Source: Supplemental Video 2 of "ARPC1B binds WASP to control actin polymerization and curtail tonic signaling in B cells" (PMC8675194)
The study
The authors study ARPC1B, a subunit of the actin-branching ARP2/3 complex, in human immune cells. They use patient-derived cells, knockout lines and the ARP2/3 inhibitor CK-666 to examine the actin cytoskeleton and signalling in B cells that have not been stimulated.

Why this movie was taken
It is part of the single-cell calcium measurements in the human Ramos B cell line. Cells were loaded for 5 min with Fluo-8 AM, a dye that brightens as cytosolic calcium rises. Left panel: control cells (the related figure uses CK-689 as the control compound). Right panel: cells treated with CK-666 for 20 min before imaging. No antigen or receptor stimulus is described. The colour scale appears to run from dark purple (low signal) to yellow (high signal). The printed clock runs from 00:00 to 05:00, read as min:s; the paper gives one image every 10 s. A scale bar is shown but its length is not stated.

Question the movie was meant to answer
How does the Fluo-8 signal of individual resting cells behave over 5 min, and does it differ between control and CK-666-treated cells?

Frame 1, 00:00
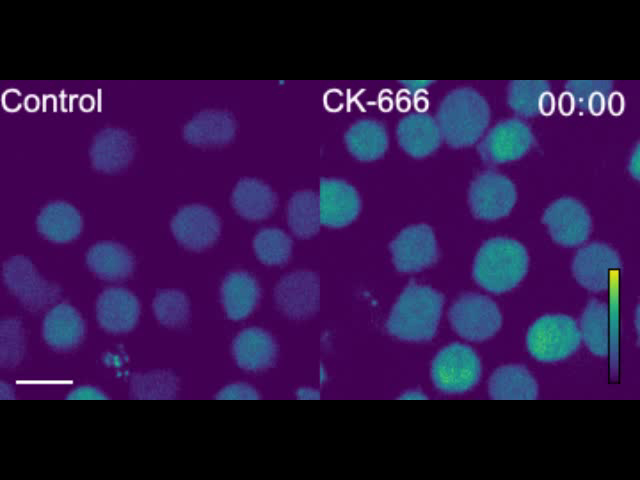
Ramos cells are human B-lymphoma cells that carry IgM B-cell receptors above a thin actin cortex. Resting B cells keep cytosolic calcium low by pumping it out of the cell and into the ER. In B cells generally, receptor signalling through Syk, BTK and PLCγ2 makes IP3, which releases ER calcium and opens store-operated channels in the plasma membrane. In resting mouse B cells, CK-666 made B-cell receptors more mobile and raised antigen-independent signalling [PMC6591008]. The movie therefore tests whether branched actin, built by ARP2/3, helps keep resting calcium quiet. One caution is that with purified proteins CK-666 blocked branching by ARPC1A-containing but not ARPC1B-containing complexes [PMC11316031], so how much branching it stops in these cells is uncertain.

At the start, after 20 min of CK-666, most treated cells already give a higher Fluo-8 signal than most controls, and a few stand well above their neighbours. Control cells are low to moderate and also differ from one another. The dye fills each cell diffusely, with no obvious local calcium hotspot. Several treated cells look angular or bear a small point, perhaps reflecting an altered cortex, while many remain round. Fluo-8 is a single-wavelength dye, so uneven loading could contribute to these baseline differences; changes within each cell over time will be more telling.

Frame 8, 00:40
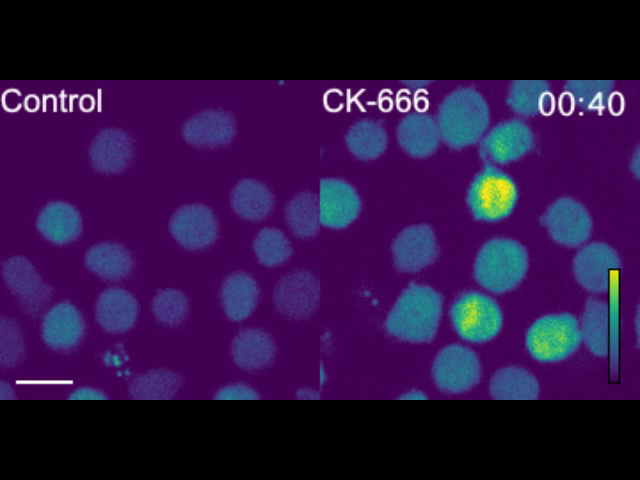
The CK-666-treated cells are firing separate, reversible calcium transients without any described stimulus. One cell stays low through 00:30, then reaches nearly the top of the Fluo-8 scale within one 10 s interval. A round cell lower down more than doubles by 00:20, eases, then climbs again. A third starts high, falls by 00:20 and recovers by 00:40, while a bright cell beneath the others dips by 00:10, is back at its starting level by 00:30 and then drops within 10 s. Such rises and falls within a cell cannot come from uneven loading, so some of the starting differences were cells caught mid-transient. The lack of synchrony argues against a shared disturbance.

Fast rises probably reflect IP3-driven ER release, perhaps with calcium entry; pumps would then clear the calcium, and feedback on IP3 receptors could produce repeats. The dye cannot identify the source.

Controls are not silent: one about doubles at 00:10 and settles by 00:40, and a few others dim. Their signal stays lower and fewer of them make large changes, consistent with branched actin restraining spontaneous signalling.

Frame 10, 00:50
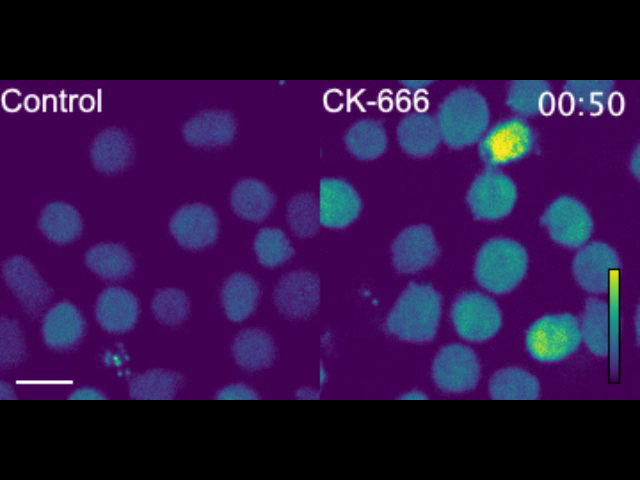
The CK-666-treated cells clear calcium about as abruptly as they release it. The cell near the top of the Fluo-8 scale at 00:40 falls to a moderate level within one 10 s interval, and a treated cell lower down also drops. Falls this fast suggest that release or entry largely stops while pumps, probably SERCA into the ER and PMCA out of the cell, remove the excess. Inhibiting ARP2/3 therefore leaves calcium clearance working. Another cell stays high, perhaps because calcium entry or continued release sustains it.

Meanwhile the partly raised neighbour just above the falling cell surges to the top of the scale, and a cell with a small point brightens modestly. A thin process appears to bridge the first pair, but one such succession cannot distinguish communication from coincidence.

Among controls, one of the brighter cells dims and a small one brightens slightly, so resting controls still fluctuate, but without comparable surges.

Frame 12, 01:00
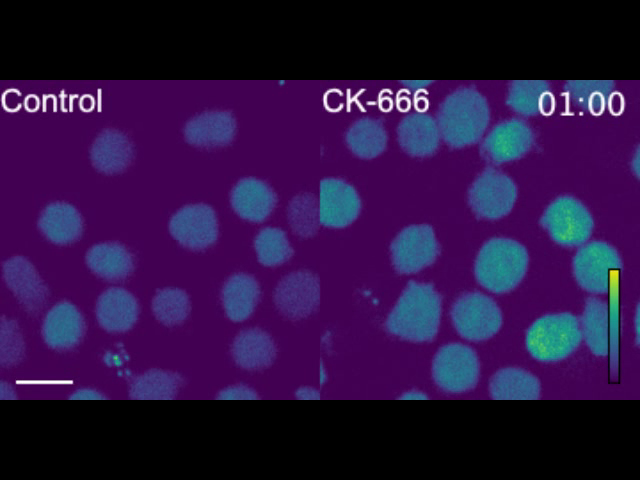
The CK-666-treated cells keep passing through calcium transients at different phases, so activity shifts between cells while the group stays raised. The cell that surged to the top of the Fluo-8 scale at 00:50 drops to a moderate level in one 10 s interval, and the neighbour that peaked before it sinks further. Two cells have now completed a sharp spike and rapid fall, which fits a brief burst of release ended by feedback and pumping. The lower bright cell stays high, only slightly dimmer, so its calcium is probably sustained by continuing entry or repeated release.

The cell with a small point climbs further as the cell touching it rises from low to moderate. Contact might link them, but a treated cell standing apart also brightens, so chance remains plausible.

One control cell brightens clearly from low to moderate. It is the same cell that brightened at 00:10, so a resting Ramos cell with ARP2/3 active can also fire twice within a minute, though it stays well below the treated peaks.

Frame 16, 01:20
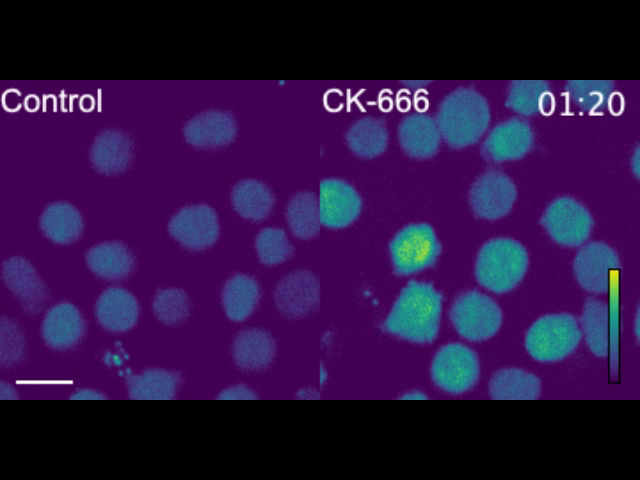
The activity has moved to a new set of CK-666-treated cells while earlier ones recover, as expected if each cell runs its own release-and-clearance cycle. An angular cell that was only moderate at 01:00 climbs in two steps, nearing the top of the Fluo-8 scale by 01:20. The larger angular cell just below it rises more slowly, and round cells near them also brighten. This stepwise climb probably reflects recruitment of more IP3 receptors or growing calcium entry. The signal spans each cell, but 10 s sampling would miss a wave's origin.

In the touching pair, the partner falls by 01:10, and the cell with a small point drops mainly by 01:20, so their falls are not synchronized. The lower bright cell stays high through 01:10, then eases by about a fifth and remains raised, so its clearance does not yet outrun whatever sustains its calcium.

The control cell that brightened at 01:00 returns to low by 01:10, and a dim one rises by 01:20. Controls thus make small, brief excursions without reaching the treated peaks.

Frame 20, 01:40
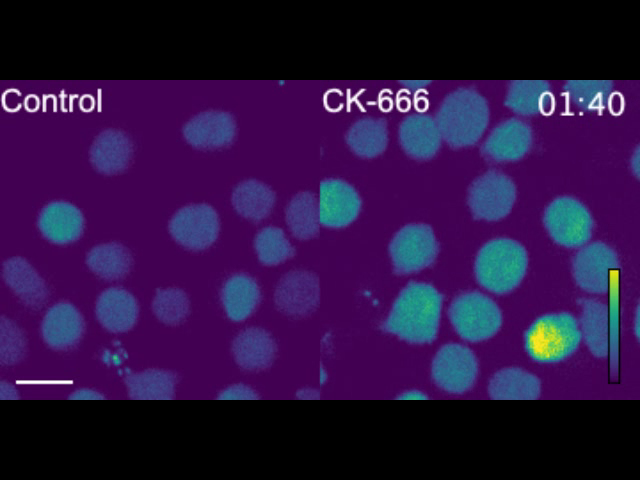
One CK-666-treated cell now surges unevenly. It is moderately raised through 01:30, then climbs to the top of the Fluo-8 scale by 01:40, most strongly on the side away from its touching neighbour. That side has been somewhat brighter since the start, by about a quarter at 01:30, so dye, organelles or cell thickness probably explain part of the pattern. During the surge the difference grows to about two fifths, which suggests some extra local release or entry, though one frame cannot show a wave's direction. The neighbour stays low, so contact does not pass the surge on at once.

The smaller angular cell drops from near the top to moderate by 01:30, while the larger one eases only slightly. A round cell below them holds its elevation through 01:30, then falls, so durations differ between cells.

One control rises from low to moderate between 01:30 and 01:40, nearly doubling, and another brightens slightly. Both stay well below the treated peak, so spontaneous signalling also occurs with ARP2/3 active, but at a lower level.

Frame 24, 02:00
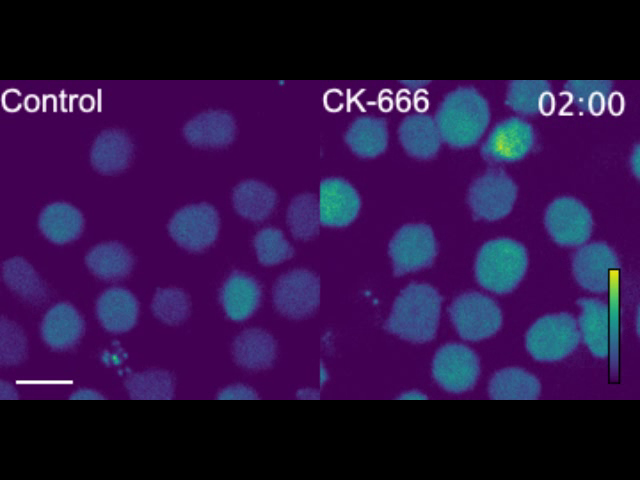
The CK-666-treated cells end one set of calcium rises as others begin. The cell that surged unevenly at 01:40 drops to a moderate Fluo-8 signal by 01:50 and is nearly even by 02:00, so the extra brightness on its one side fell with the surge. A second cell, the one with a small point, holds a brighter zone along one side through 01:50, then dims, and the zone fades by 02:00. A weaker version of the zone was there from the start, so fixed dye or organelle layout could explain most of it, with local release or entry adding a little.

The larger angular cell dims mainly after 01:50, as does the round cell beside it. Near the top of the field, a cell brightens slightly by 01:50 and strongly by 02:00, when the large cell beside it also rises.

The low neighbour of the 01:40 surger now climbs to moderate. A delayed link through the contact is possible, but so is chance.

One control settles by 01:50, while another dips and then rises by about 70% by 02:00, so resting controls can also repeat rises, at a lower level.

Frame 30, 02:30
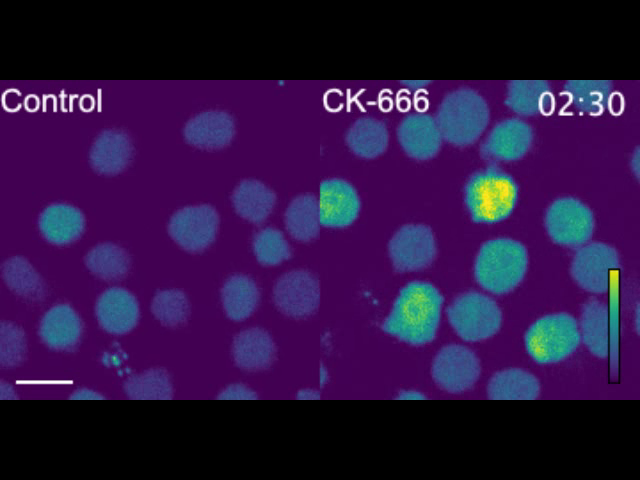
The CK-666-treated cells are repeating their calcium cycles, and their rises differ in pace. The cell below the 02:00 surger climbs gently through 02:20, then jumps to the top of the Fluo-8 scale by 02:30. A slow foot followed by a steep rise suggests a threshold: small releases probably build until calcium sensitizes more IP3 receptors. The surger itself falls by 02:10, so a link between these neighbours is possible but unproven.

The larger angular cell, which had recovered by 02:00, climbs again from 02:20, with a small dim centre ringed by higher signal, probably reflecting the nucleus or another organelle. The round cell beside it makes a brief rise at 02:20 and falls by 02:30, so recovered cells can fire again within about half a minute. The central round cell, steadily raised until now, brightens by a third at 02:10 and eases. The lower-right cell rises at 02:10, eases, then rises again, mostly along its usual brighter side.

Controls also cycle: the brightest falls by 02:20, one near the field's lower edge rises only at 02:10, and another brightens at 02:10 and 02:30. The cycling is therefore not unique to CK-666, and its effect looks like more of an existing activity.

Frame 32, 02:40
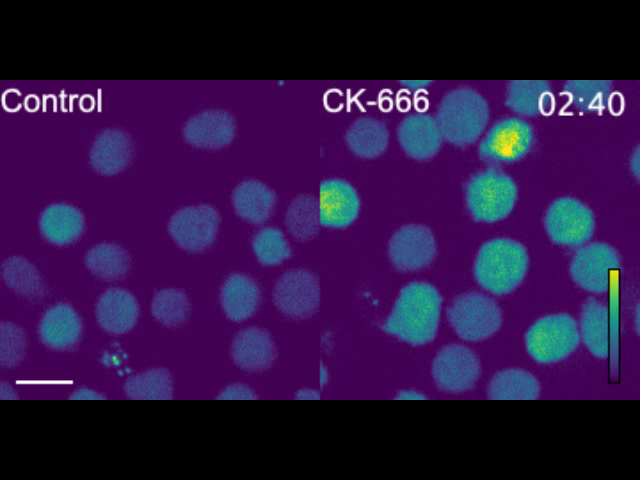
The CK-666-treated cells pass peak activity from one neighbour to the next again. The cell that surged at 02:30 drops to moderate Fluo-8 signal as the cell above it, the 02:00 surger, jumps from moderate to the top of the scale, so this upper cell has refired about 40 s after its last peak. A thin process still appears to join them. They are the pair that fired in the same lower-then-upper order at 00:40 and 00:50, which makes signalling between them more plausible. At 02:00, however, the upper cell fired first, so two independent oscillators could also explain it.

The larger angular cell dims by about a fifth. Its dim centre becomes harder to see but does not vanish, and it was faintly present in earlier quiet frames too, so it more likely marks a fixed structure such as the nucleus than a feature of the transient. The lower-right cell eases slightly and keeps its brighter side. Cells near the right edge rise meanwhile, and the left-edge cell reaches its highest level so far.

One moderate control falls to low, while two others brighten slightly, so controls also rise and recover over 10 s, at lower signal.

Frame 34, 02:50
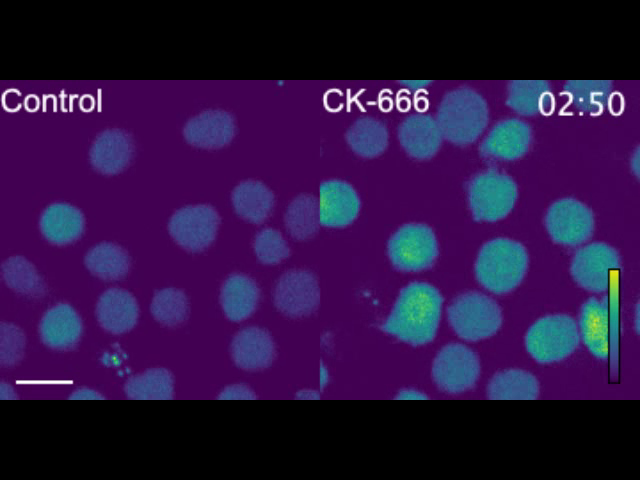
The CK-666-treated cells start new calcium rises as others recover, and recovered cells keep their ability to fire. The cell above the larger angular one jumps from low to fairly high Fluo-8 signal in one 10 s interval, slightly stronger along its lower side. It is the smaller angular cell that peaked at 01:20, so its stores have probably refilled enough for another release. The larger angular cell brightens again too. Its dim centre is faint now but still detectable, so small changes in focus or cell position could account for the weaker ring, and it says little about where calcium is released.

The upper cell of the bridged pair drops from its peak to moderate, and its partner dims further without refiring, so one cell's surge does not promptly trigger the other. A right-edge cell climbs close to the top of the scale while the lower-right cell touching it dims.

Among controls, a small moderate cell falls to low, one dims slightly and the rest barely change.

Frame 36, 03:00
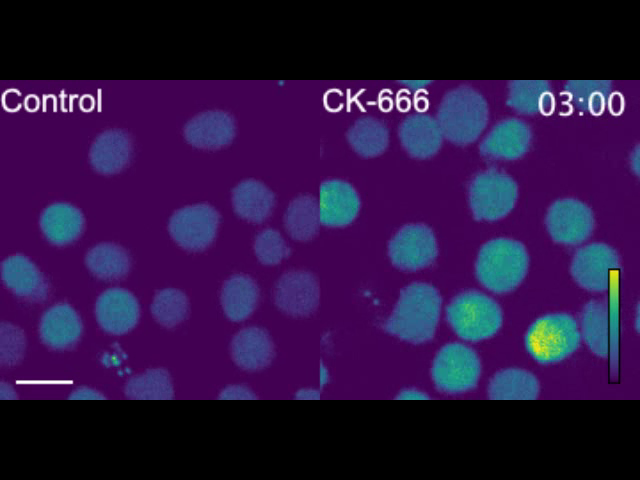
The CK-666-treated cells hand activity to a new set. The lower-right cell jumps from moderate to the top of the Fluo-8 scale in 10 s, strongest on the side away from its touching right-edge neighbour, which drops from near the top to fairly low. That side has been brighter for most of the recording, but the difference is now the largest so far, nearly half again as bright as the side by the neighbour. A fixed layout of dye or organelles probably sets the bias, and extra local release or entry may deepen it during surges. A signal passed through the contact might be expected to appear first near it, so this pattern gives little support to relay, though 10 s sampling could miss the start.

The larger angular cell falls sharply and the smaller one to moderate, while the round cell beside the larger rises from low to fairly high and the one below it brightens too.

Two controls rise from low to moderate together, without touching, while another dims. Resting cells thus still start spontaneous rises with ARP2/3 active, but these stay below the treated peaks.

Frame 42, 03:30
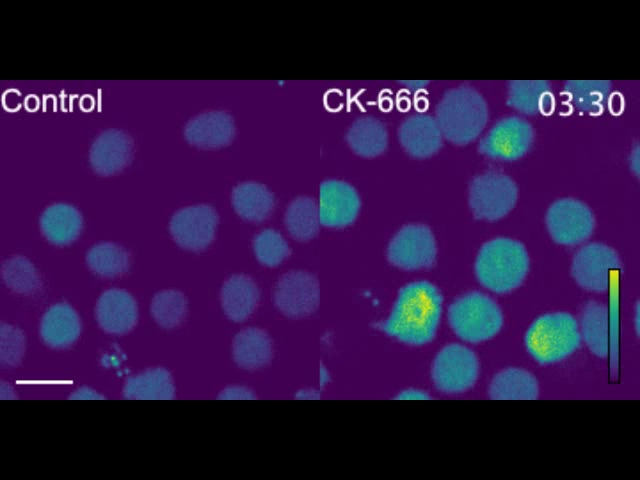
The CK-666-treated cells refire, and two of them show their earlier spatial patterns again. The lower-right cell drops to a lower, more even Fluo-8 signal by 03:10, then brightens again on the side away from its neighbour from 03:20, nearing the top of the scale by 03:30. This bias now matches its usual one, so it fits a fixed layout of dye or organelles as well as a stable release site. The larger angular cell edges up by 03:20, then doubles around its small dim centre. Since that centre is also present when the cell is quiet, the ring probably outlines the nucleus or another organelle and becomes easier to see when calcium is high.

The upper cell of the bridged pair also refires by 03:30, while its partner has been low since 03:10. The upper cell therefore needs no immediate partner surge, which favours independent oscillators.

Two controls rise at 03:10 and recover by 03:30, and a small one rises at 03:20. All stay well below the treated peaks.

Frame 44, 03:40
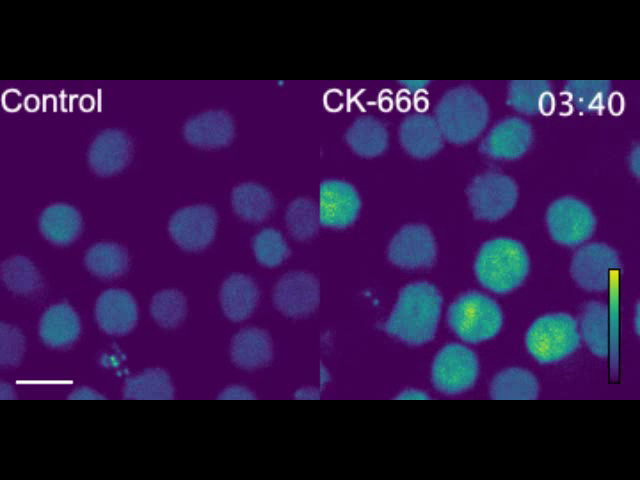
The CK-666-treated cells shift activity to another set, with recovery and new rises overlapping. The larger angular cell drops from near the top of the Fluo-8 scale to moderate in 10 s, and its dim centre remains, as expected of a fixed structure. The round cell beside it rises by a fifth to high, brightest in a band within the half facing that neighbour. The band has been faintly visible in this cell from early on and stands out more now, so organelle or dye layout probably sets its place while release or entry may add to it. These two showed the same fall-and-rise order at 03:00, but other rises did not follow it, so a fixed relay is unlikely.

The left-edge cell, a central round cell and others also brighten without touching one another; chance overlap or a diffusible signal could explain this. The lower-right cell stays high, though its brightness is less confined to one side. At 03:00 it fell within 10 s, so this rise is better sustained, probably by continuing release or entry. The upper bridged cell recovers while its partner stays low.

Controls barely change, a quiet interval consistent with weaker resting activity.

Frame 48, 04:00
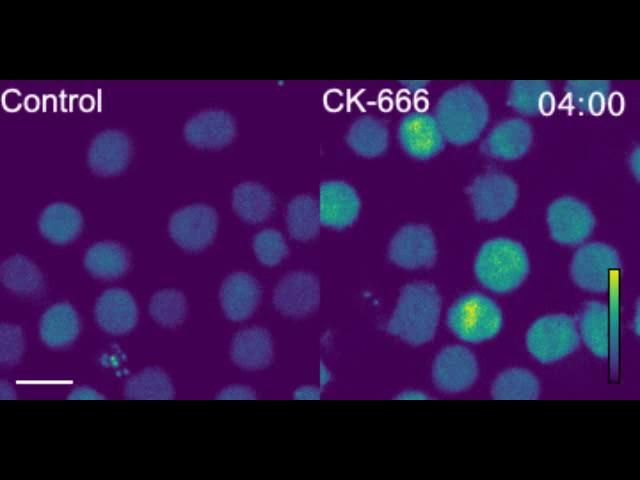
The CK-666-treated cells can hold calcium high and rise again without recovering in between. The round cell beside the larger angular one dips by only about a tenth by 03:50, then climbs by a fifth by 04:00, with its bright band strongest yet in the same place. The band weakens during the dip but does not disappear, and it was faintly visible when the cell was quiet, so organelle or dye layout probably sets its position. Its extra contrast at each rise suggests that some release or entry is local. Such a small dip fits continuing release or entry better than full emptying and refilling of stores.

A cell in the upper row stays low through 03:50, then more than doubles; the large cell touching it brightens by about a third. The left-edge cell rises to 03:50 and the lower-right cell holds until then; both then fall by about a quarter. The lower-right cell's neighbour starts rising before that fall, so its rise does not depend on the fall.

The central round cell stays raised, while the cell below the round one declines stepwise. Controls show mostly slight drifts, so the difference in activity persists.

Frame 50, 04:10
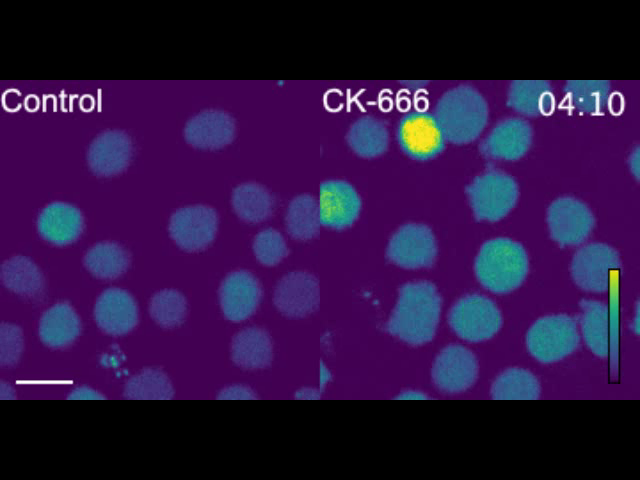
The CK-666-treated cells show both spread and collapse of calcium rises. The upper-row cell that surged at 04:00 climbs further, until nearly half of it sits at or near the top of the Fluo-8 scale, hiding its true peak and any internal pattern. Calcium still building after 10 s suggests that release keeps recruiting IP3 receptors or that store-operated entry adds to it. The large cell touching it does not rise further, so even this strong surge does not promptly spread by contact.

The round cell beside the larger angular one drops to moderate and its band weakens, as expected if local release or entry stops. The left-edge cell rebrightens by about a quarter as a whole; it is cut by the edge of the field and always looks brighter there, so its pattern does not locate a release site. Both angular cells rise, and the lower bridged cell climbs from low to moderate with only a slight rise above it, again favouring independent oscillators.

One control rises from moderate to fairly high, the strongest control response so far, and another brightens modestly. Controls can therefore fire clearly too, if less often and from a lower level.

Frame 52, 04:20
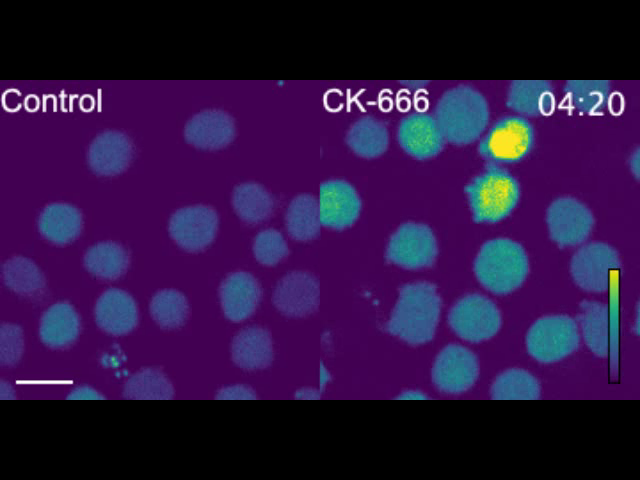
The bridged pair of CK-666-treated cells now surges together for the first time. The upper cell goes from moderate to a Fluo-8 signal that saturates most of its interior, while its partner climbs from moderate to near the top of the scale. Both had already begun rising by 04:10, the partner more clearly, so a slow foot again precedes the steep phase. Intermittent coupling, by a released signal such as ATP or through the process, could align them. Yet each has also fired without the other, so chance overlap is an equally simple explanation, and 10 s sampling hides which surged first.

The upper-row cell falls from saturation to fairly high within 10 s, so even the strongest rise is cleared quickly under CK-666. The left-edge cell dims a little. The smaller angular cell brightens as the larger one dims slightly.

The control that rose strongly at 04:10 drops to moderate, a brief excursion, while most other controls barely change.

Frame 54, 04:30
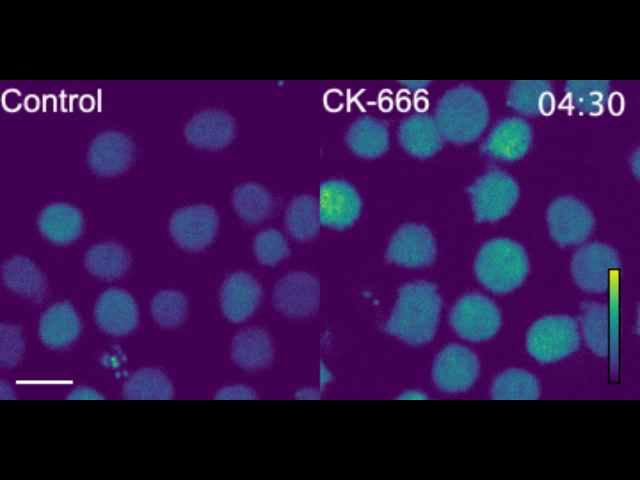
The bridged pair of CK-666-treated cells now clears calcium together, ending their first joint surge. The upper cell falls by nearly half, from saturating to fairly high Fluo-8 signal, while its partner drops from near the top of the scale to an even, moderate level. Each cell's own feedback and pumps could produce this matching fall, so it adds little evidence for coupling. The upper cell stays higher, probably because it started higher or still has some release or entry.

The left-edge cell stays raised and almost unchanged, a plateau rather than a new spike, so continuing calcium entry or steady release may hold it there. The upper-row cell settles to moderate as the separate cell beside it rises from low to moderate. The smaller angular cell recovers by about a fifth, while the larger one brightens slightly.

One control brightens by about a quarter and a small one dims, so resting activity in the control field remains weak.

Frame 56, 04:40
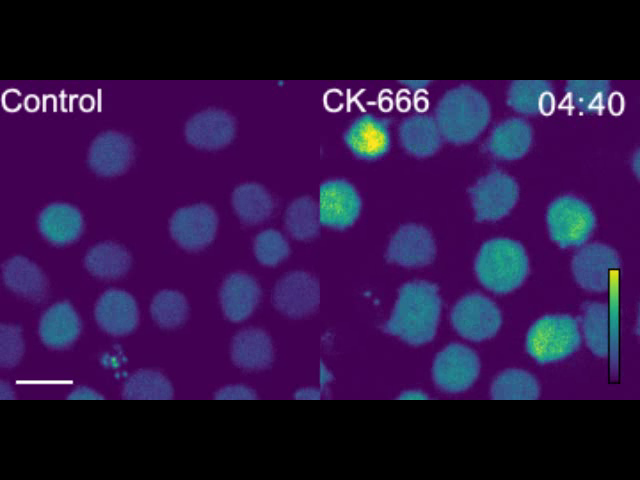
The CK-666-treated cells start another set of calcium rises while the last set clears. The separate cell at the end of the upper row, which had risen only to moderate at 04:30, now reaches saturating Fluo-8 signal. This slow foot before a steep rise again fits a threshold at which calcium sensitizes more IP3 receptors. It is brighter by about a fifth on the side toward the upper-row cell. This cell was even from side to side in its quiet frames, so the unevenness belongs to this rise and probably marks local release or entry. The upper-row cell itself falls to low and the two do not touch, so direct contact is unlikely to explain the sequence.

The lower-right cell climbs again by a third, with its usual brighter side. A cell near the right edge nearly doubles, with a patch on its lower side that has also been there for much of the recording.

Both bridged cells and the smaller angular cell continue to recover, while the left-edge cell stays raised. Controls change little, so the contrast in activity persists late in the recording.

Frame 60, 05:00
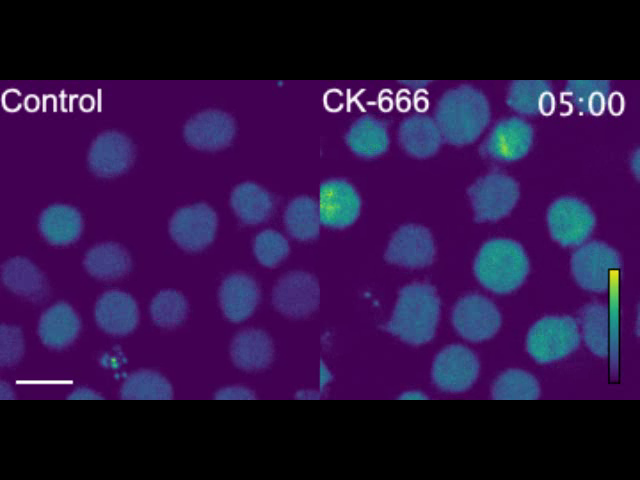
The CK-666-treated cells end the recording still cycling. The upper bridged cell edges up by 04:50, then refires by 05:00, brightest in a narrow band toward its lower side. Its partner dims to low, so any coupling between them is intermittent at most. The separate upper-row cell clears its saturating Fluo-8 signal in two steps: at 04:50 it is still about a fifth brighter on its inner side, and by 05:00 nearly even, as if local release or entry outlasted recovery in the rest of the cell. The lower-right and right-edge cells also fade, while the left-edge cell stays raised.

One small control doubles at 04:50 and recovers by 05:00; another at the panel border also doubles and stays moderate. Clear rises therefore also occur with ARP2/3 active.

Across five minutes, whole treated cells make about 3.6 rises each of more than 40%, against about 1.5 in controls, and they rise from a higher level. This fits a loosened cortical restraint on receptor signalling, but the movie measures only calcium, in one field per condition.

